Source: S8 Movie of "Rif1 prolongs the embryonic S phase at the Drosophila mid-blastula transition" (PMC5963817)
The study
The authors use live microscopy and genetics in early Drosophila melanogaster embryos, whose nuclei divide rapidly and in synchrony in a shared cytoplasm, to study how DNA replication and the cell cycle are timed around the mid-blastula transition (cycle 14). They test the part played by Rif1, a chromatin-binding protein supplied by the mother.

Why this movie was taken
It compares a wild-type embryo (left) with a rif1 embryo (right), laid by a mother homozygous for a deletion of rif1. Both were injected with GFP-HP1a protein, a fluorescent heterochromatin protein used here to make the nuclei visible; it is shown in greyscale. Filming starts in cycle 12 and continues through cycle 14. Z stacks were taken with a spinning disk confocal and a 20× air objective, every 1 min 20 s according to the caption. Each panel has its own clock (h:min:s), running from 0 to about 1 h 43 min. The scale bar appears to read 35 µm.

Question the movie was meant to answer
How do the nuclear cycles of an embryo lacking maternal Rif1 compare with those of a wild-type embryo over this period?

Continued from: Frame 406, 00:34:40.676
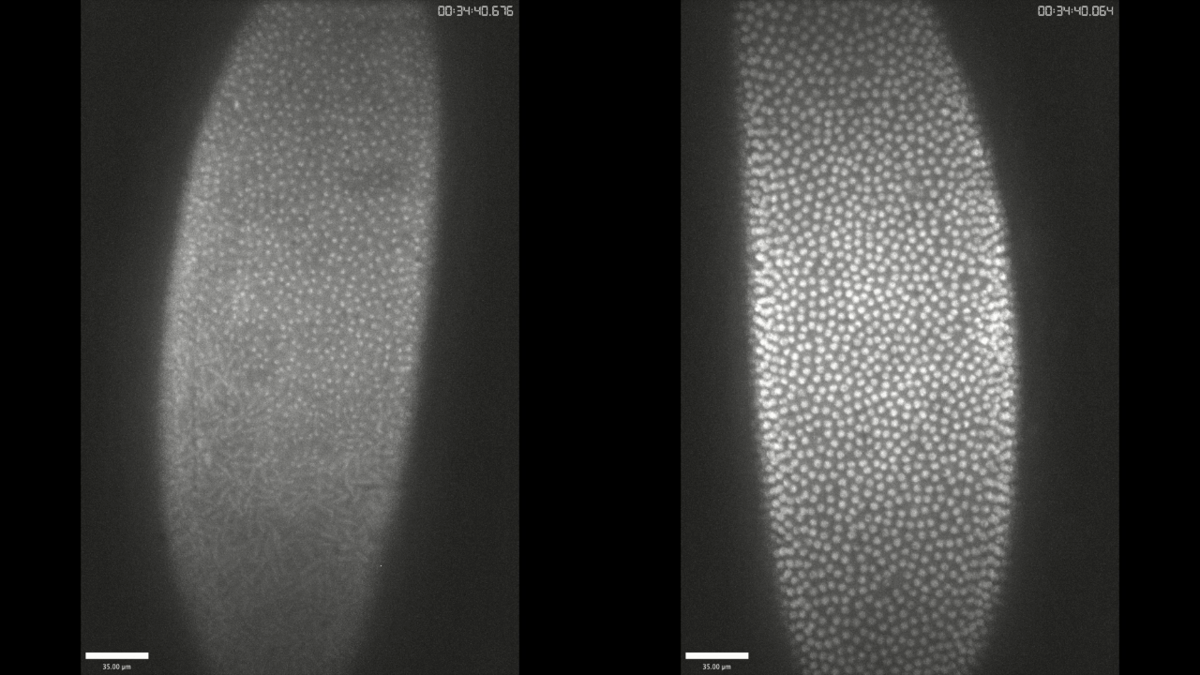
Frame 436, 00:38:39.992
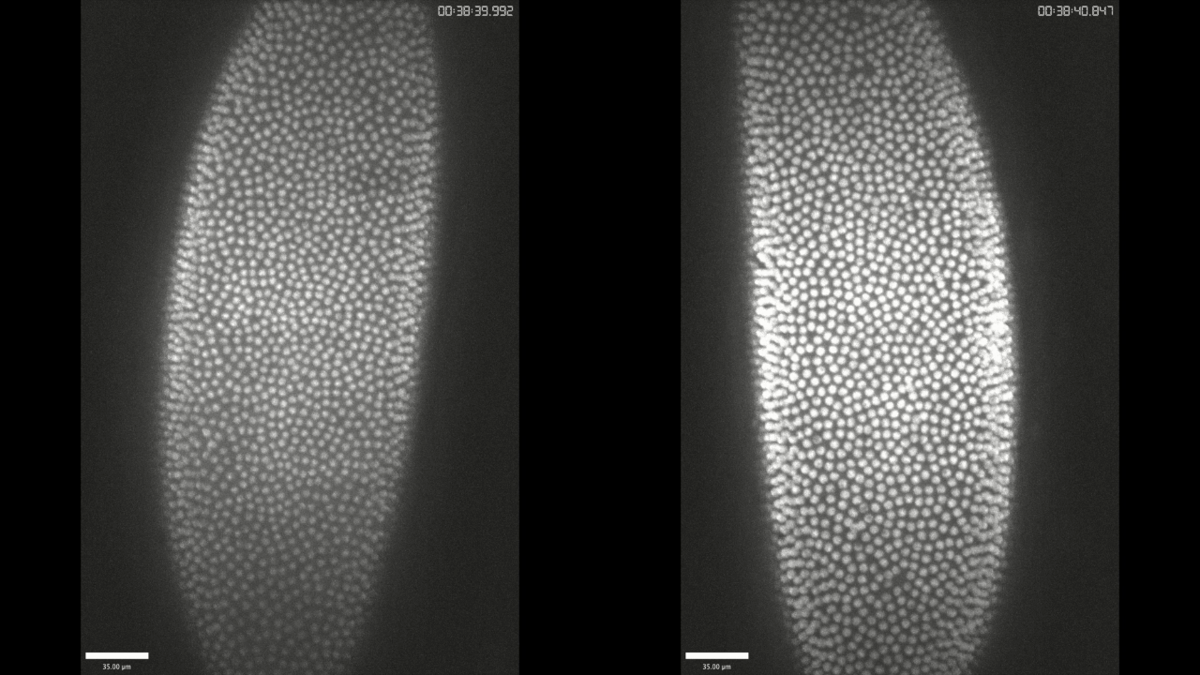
The wild-type embryo completes mitosis 13 and joins the rif1 embryo in interphase 14, so both now stand at the stage where S phase normally lengthens sharply. By 36:00 wild-type daughter chromatin has replaced the streaks even at the late-dividing end, and by 38:40 round nuclei cover the surface, still dimmest at that end. As in earlier cycles, this fits rebuilt envelopes importing GFP-HP1a. Wild-type nuclei now resemble rif1 nuclei at 34:40, in keeping with the roughly four-minute rif1 lead, so early nuclear refilling appears similar without maternal Rif1.

The rif1 nuclei, about 7 to 8 minutes into cycle 14, keep brightening and show no condensation or release. A few are dimmer than their neighbours, perhaps lying deeper or damaged after division, but this magnification cannot distinguish those. From other work, Cdc25 loss and late satellite replication normally prevent early mitosis here; neither embryo has yet reached the time that would test this.

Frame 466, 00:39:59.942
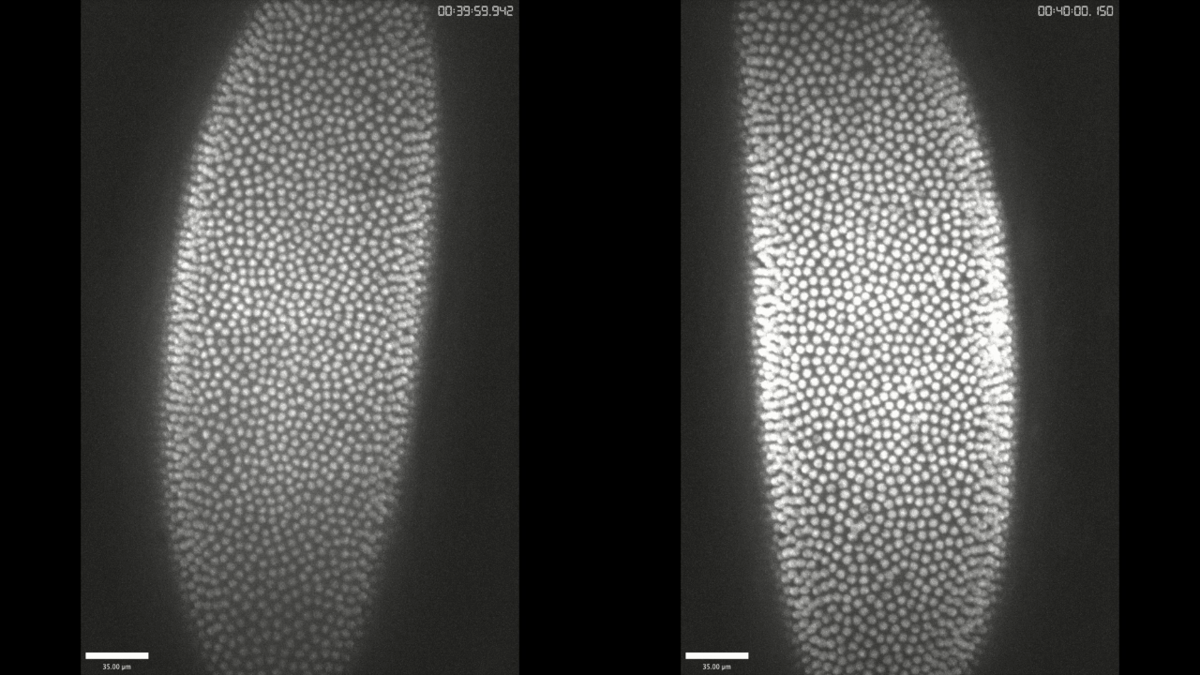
Both embryos continue early interphase 14, and wild type is still in the rapid phase of nuclear refilling. In this single 80-second step the wild-type nuclei become brighter and slightly larger, including those at the late-dividing end, which remain the dimmest. This fits continuing GFP-HP1a import and binding to chromatin, with the mitotic wave's timing difference still carried into the new cycle, though uneven spread of injected protein could add to it.

The rif1 nuclei change much less. They are further into the cycle, about 8 to 9 minutes after daughters appeared against roughly 4 to 5 in wild type, so their import may be slowing, although the brightest nuclei are near saturation and could hide further gain. They stay round and in place, with no condensation or release. In cycle 13 they held their protein for about 12 minutes, so this does not yet show whether interphase 14 lengthens without maternal Rif1.

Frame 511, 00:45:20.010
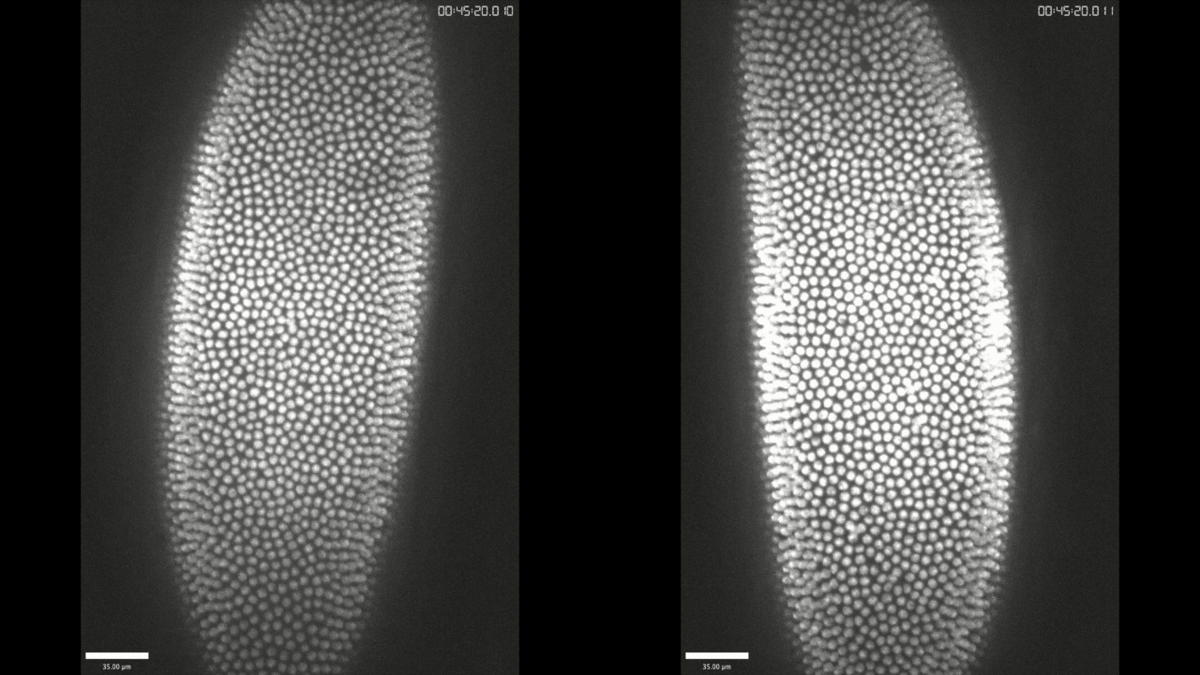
The rif1 embryo's interphase 14 has now outlasted its interphase 13, so lengthening at this cycle does not depend entirely on maternal Rif1. About 13 to 15 minutes after daughter chromatin appeared, its nuclei remain round and full of GFP-HP1a. In cycle 13 they were already releasing the protein at about 12 minutes, though the margin is only one or two samples. Falling Cdc25, or partial S-phase lengthening by other routes, could be restraining Cdk1; neither is measured here.

The wild-type nuclei, about 9 to 11 minutes into the cycle, keep importing protein. They brighten and swell as the cytoplasm darkens, and the late-dividing end gains too, though it is still dimmest. The rif1 nuclei gain less, but they are near saturation. A few seen side-on show brighter points, possibly HP1a gathering on heterochromatin, but this magnification cannot confirm it. Neither embryo shows condensation, so how far interphase 14 extends in either remains open.

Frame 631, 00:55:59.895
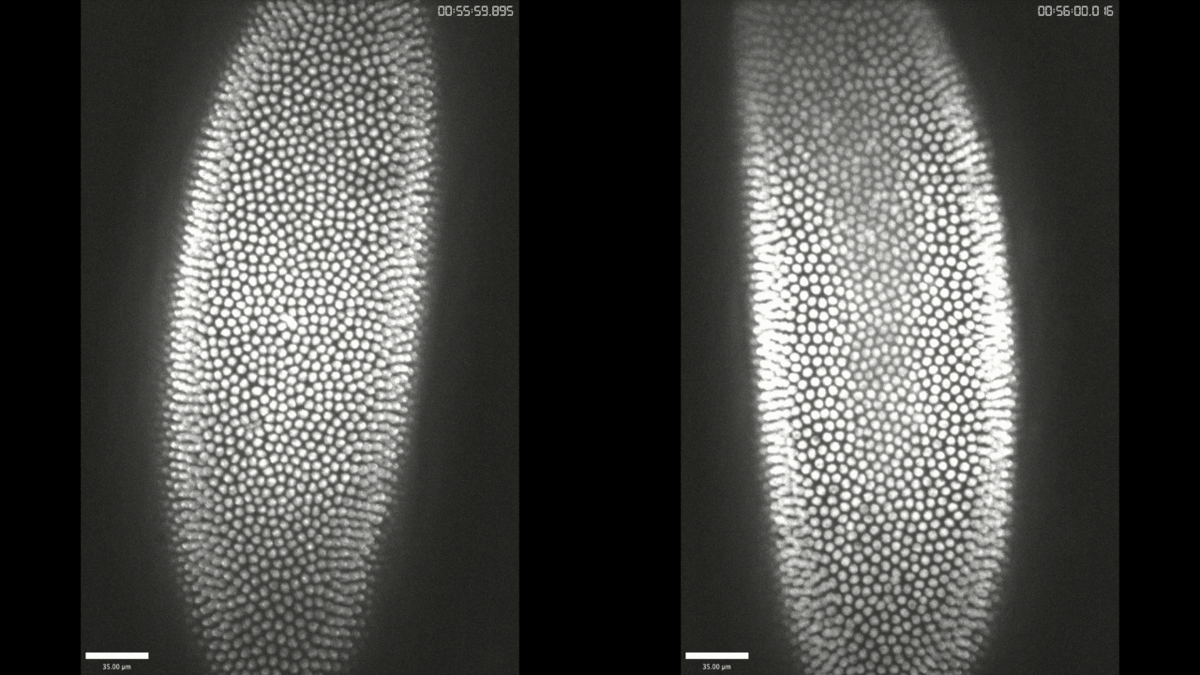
The rif1 embryo is starting mitosis 14 while the wild-type embryo stays in interphase 14. Until about 53:20 the rif1 nuclei hold their GFP-HP1a. By 54:40 those toward one end are dimming, and by 56:00 that end and a strip along the middle of the exposed surface have dimmed while the cytoplasm around them has brightened, as when protein escaped before the last two mitoses. Flanking nuclei remain full and round, so release is regional, perhaps an early Cdk1 wave; local differences in mitotic activators are another possibility. Condensation and division are not yet visible.

Release begins about 22 to 24 minutes after rif1 daughters appeared, against roughly 12 in cycle 13. Interphase 14 therefore does lengthen without maternal Rif1, but is probably cut far short: in other work, wild-type cycle 14 lasts over an hour. Rif1-null embryos have a shorter S phase 14 with little late satellite replication (PMC9245680), and in normal embryos the Cdc25 protein Twine takes 20 to 30 minutes of interphase 14 to fall below detection (PMC7162543). Early relief of Chk1 restraint while some Cdc25 persists could thus permit mitosis; neither is measured. Wild-type nuclei, about 20 to 22 minutes in, have not quite reached the same cycle age.

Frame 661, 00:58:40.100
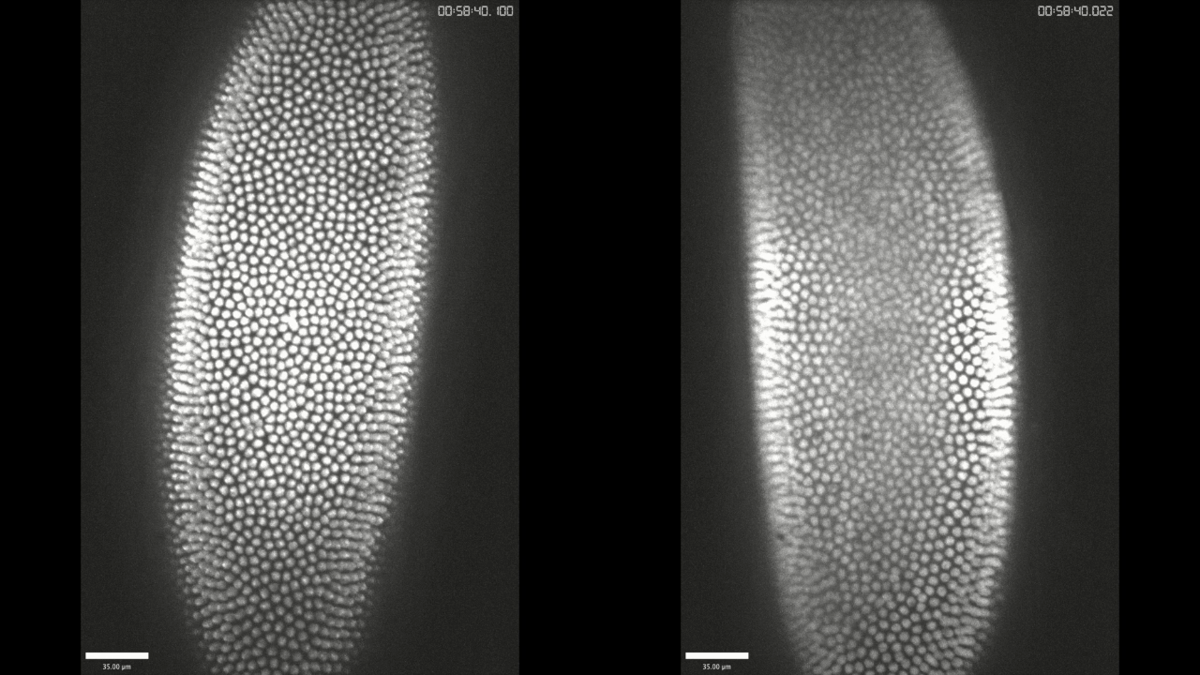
The rif1 embryo is committing to a premature mitosis 14: release of GFP-HP1a now spreads from the first end and central strip out to both flanks and toward the opposite end. At 57:20 the strip has widened by several nuclei on each side. By 58:40 most of the exposed surface holds dim nuclei in a brightened cytoplasm, while bands of nuclei along both flanks, broadest on one, and some at the far end stay fuller. This continuous advance favours a spreading Cdk1 wave over separate mitotic domains, though no daughters are visible yet. It is slower than in mitosis 13, where release covered nearly the whole surface within one or two samples. In other work, mitotic waves slow with each syncytial cycle in normal embryos (PMC3813724), so this partly continues that trend; residual Chk1 activity or dwindling Cdc25 could slow it further.

Wild-type nuclei, now about 23 to 24 minutes into cycle 14, stay full and unchanged. They have reached roughly the age at which rif1 release began, so the difference is no longer just a head start. It fits maternal Rif1 helping to hold off mitosis 14.

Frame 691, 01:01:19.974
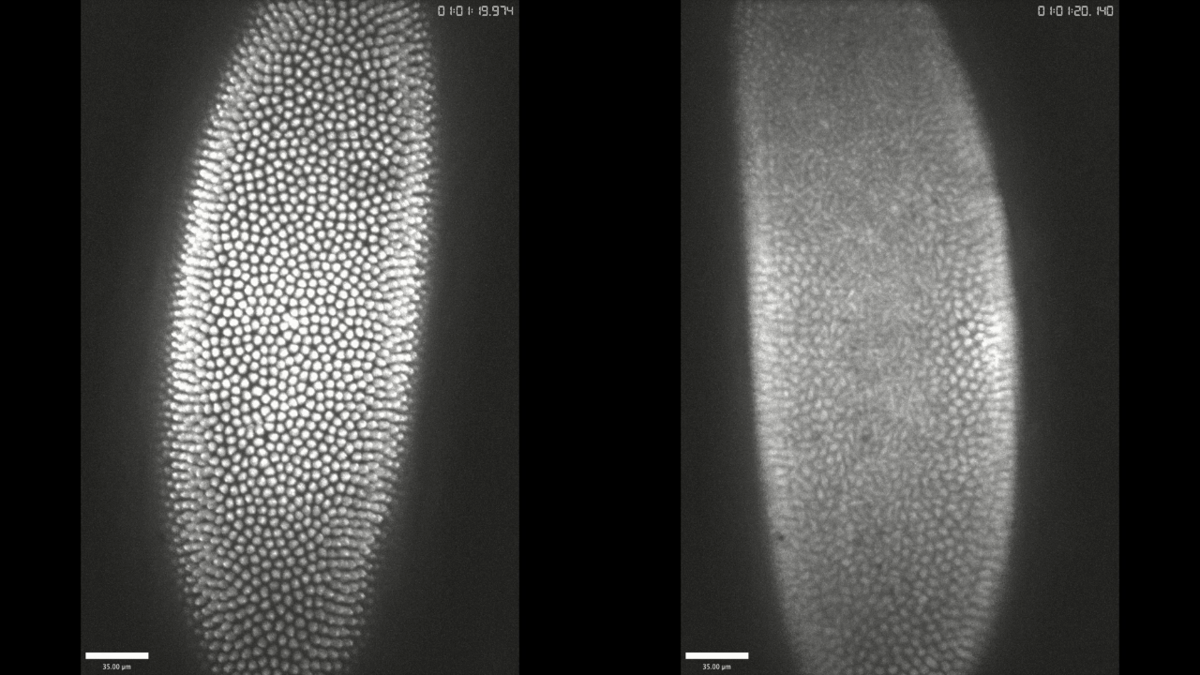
The rif1 embryo is carrying mitosis 14 through almost its whole visible surface, and the nuclei that led the wave are now well into division. At 1:00:00 the end that released GFP-HP1a first and the central strip show streaks like those around the spindles of mitoses 12 and 13. By 1:01:20 streaks cover most of the surface, and the first end has faded to fine specks, perhaps the first daughter chromatin, though this is barely resolved. Only a shrinking patch on one flank keeps fuller nuclei, so the front is still closing inward, more than five minutes after it began.

A sweep like this resembles the earlier syncytial mitoses. In other work, wild-type cells instead divide after cellularisation, in separate domains set by local Cdc25 transcription.

Wild-type nuclei, about 25 to 27 minutes into interphase 14, stay full. Side-on ones show bright points toward the surface, probably HP1a on apical heterochromatin.

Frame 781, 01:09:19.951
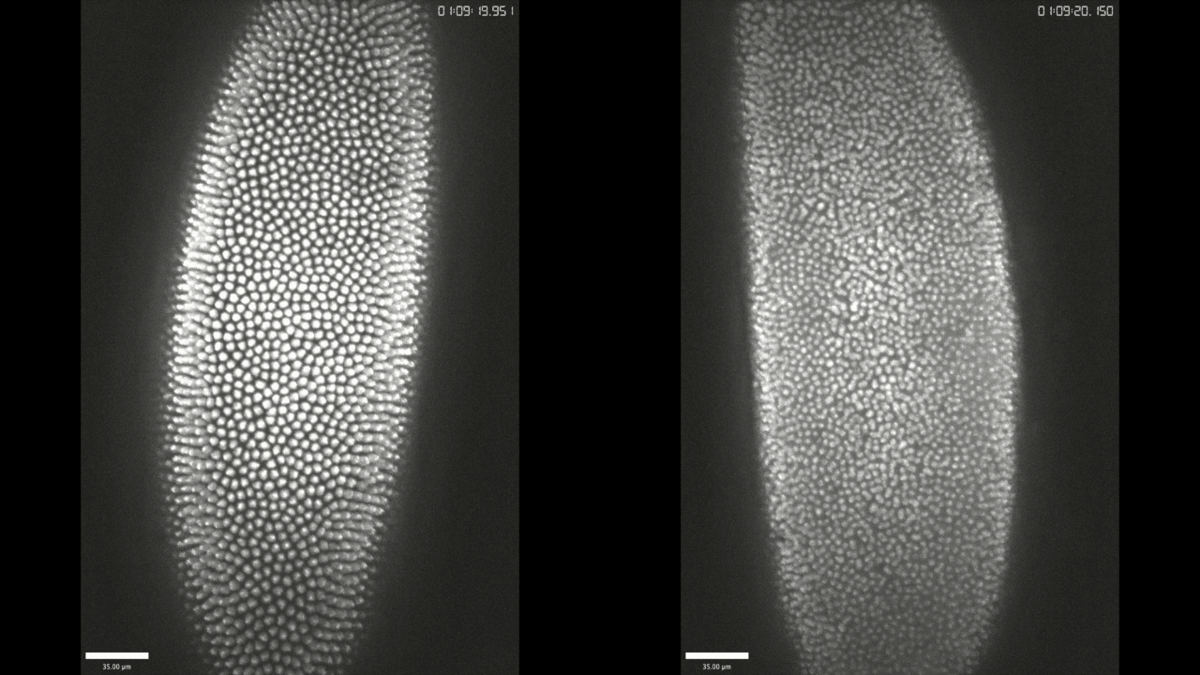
The rif1 embryo completes its premature mitosis 14 and enters cycle 15, while the wild-type embryo stays in interphase 14. By 1:04:00 compact rif1 daughter nuclei are recovering GFP-HP1a along the central strip and toward the first end. Points reach most of the late flank only by 1:06:40, and its nuclei are still smallest at 1:09:20, so exit repeats the order of entry, spread over about five minutes.

The rif1 nuclei are now about half their former apparent area, as expected early in a cycle with the HP1a pool shared among more nuclei. About 1.6 to 1.7 times as many can be resolved as before mitosis, against a doubling at mitoses 12 and 13. Their spacing and size are also more uneven than after mitosis 13. The shortfall and the larger or touching nuclei could reflect faulty segregation in some, or just crowding and asynchrony.

From daughters to daughters, rif1 cycle 14 lasted roughly 30 to 33 minutes over the centre. Wild-type nuclei, about 33 to 35 minutes in, remain full without release, strengthening the case that maternal Rif1 helps prolong cycle 14.

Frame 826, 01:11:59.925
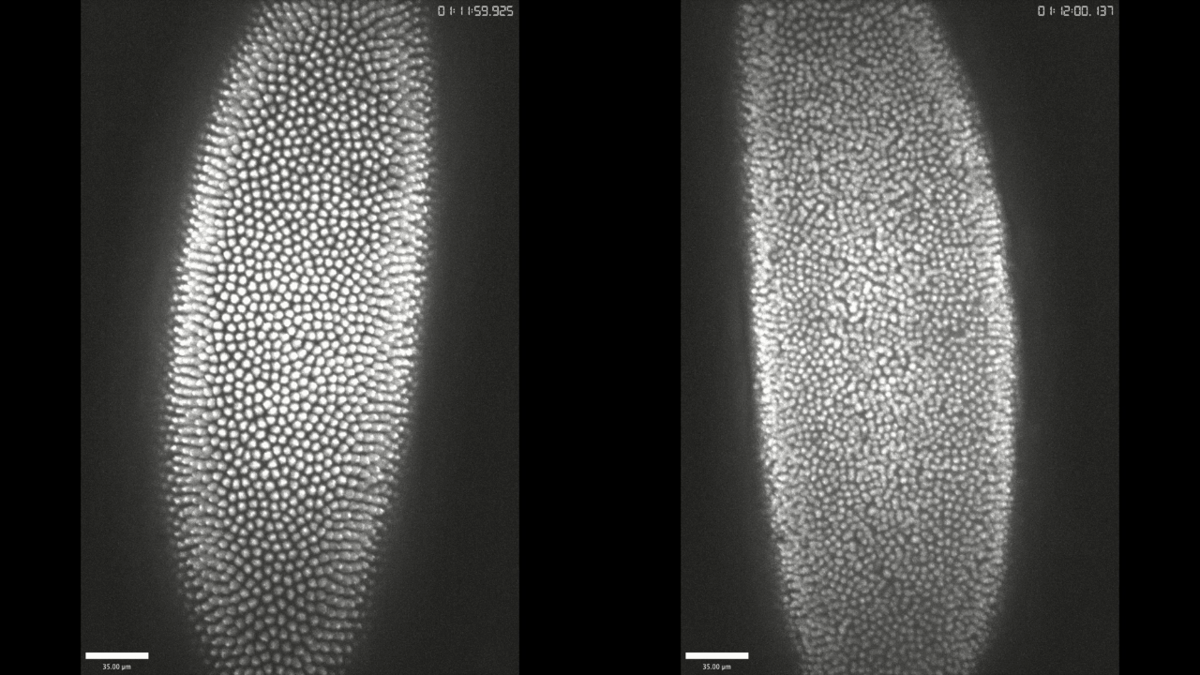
The rif1 embryo is settling into interphase 15 as the nuclei that divided last rebuild and refill. Along the late flank, tiny, faint nuclei in a bright cytoplasm become larger, rounder and brighter by 1:10:40 and still fuller by 1:12:00, while the cytoplasm there darkens. This fits resealed envelopes re-importing GFP-HP1a, so the division wave's delay now survives mainly as a difference in nuclear size.

Central rif1 nuclei, about 8 minutes past division, gain proportionally less, and many still look elongated or touching, whereas those on the late flank are rounder and better separated. Asynchrony alone is therefore a weaker explanation; crowding, overlap in depth or incomplete separation remain possible. One small gap on the late flank could mark lost nuclei, but their fate is not visible.

Wild-type nuclei, about 36 to 38 minutes into interphase 14, stay full and unchanged, now older than the whole central rif1 cycle 14. Their block to mitosis therefore still holds.

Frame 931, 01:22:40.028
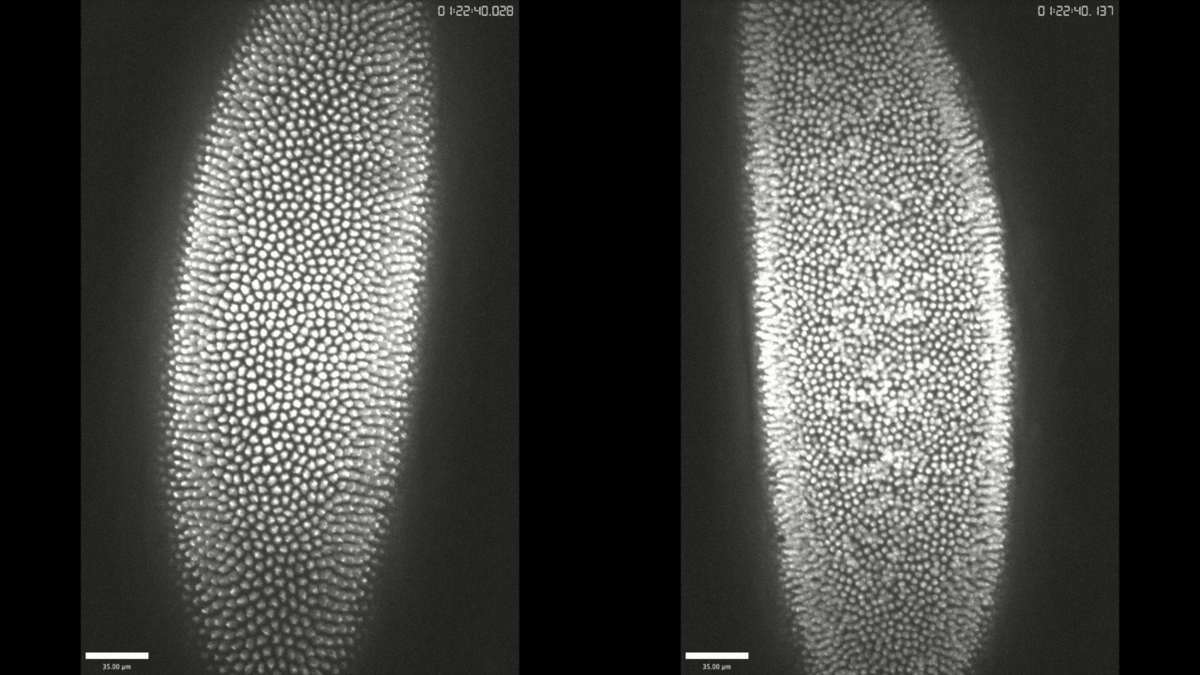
The rif1 embryo stays in interphase 15, refilling and reorganising its nuclei rather than heading straight into another division. GFP-HP1a rises in the nuclei while the cytoplasm darkens, fastest until about 1:17 and then slowing, and late-flank nuclei catch up with central ones. Most central nuclei now resolve as separate, rounder bodies, so much of the earlier touching was probably crowding or early-cycle shape rather than failed separation. Bright clusters persist along the middle, possibly nuclei overlapping in depth, but missegregation is not excluded. About 16 to 19 minutes after daughters appeared, no release is visible; this is longer than interphase 13, but not yet as long as rif1 interphase 14.

Wild-type nuclei, about 46 to 49 minutes into interphase 14, still hold back mitosis. Those seen side-on look longer, with bright points still facing the surface. This fits the apical-basal elongation that accompanies cellularisation in other work, though membranes are unlabelled here.

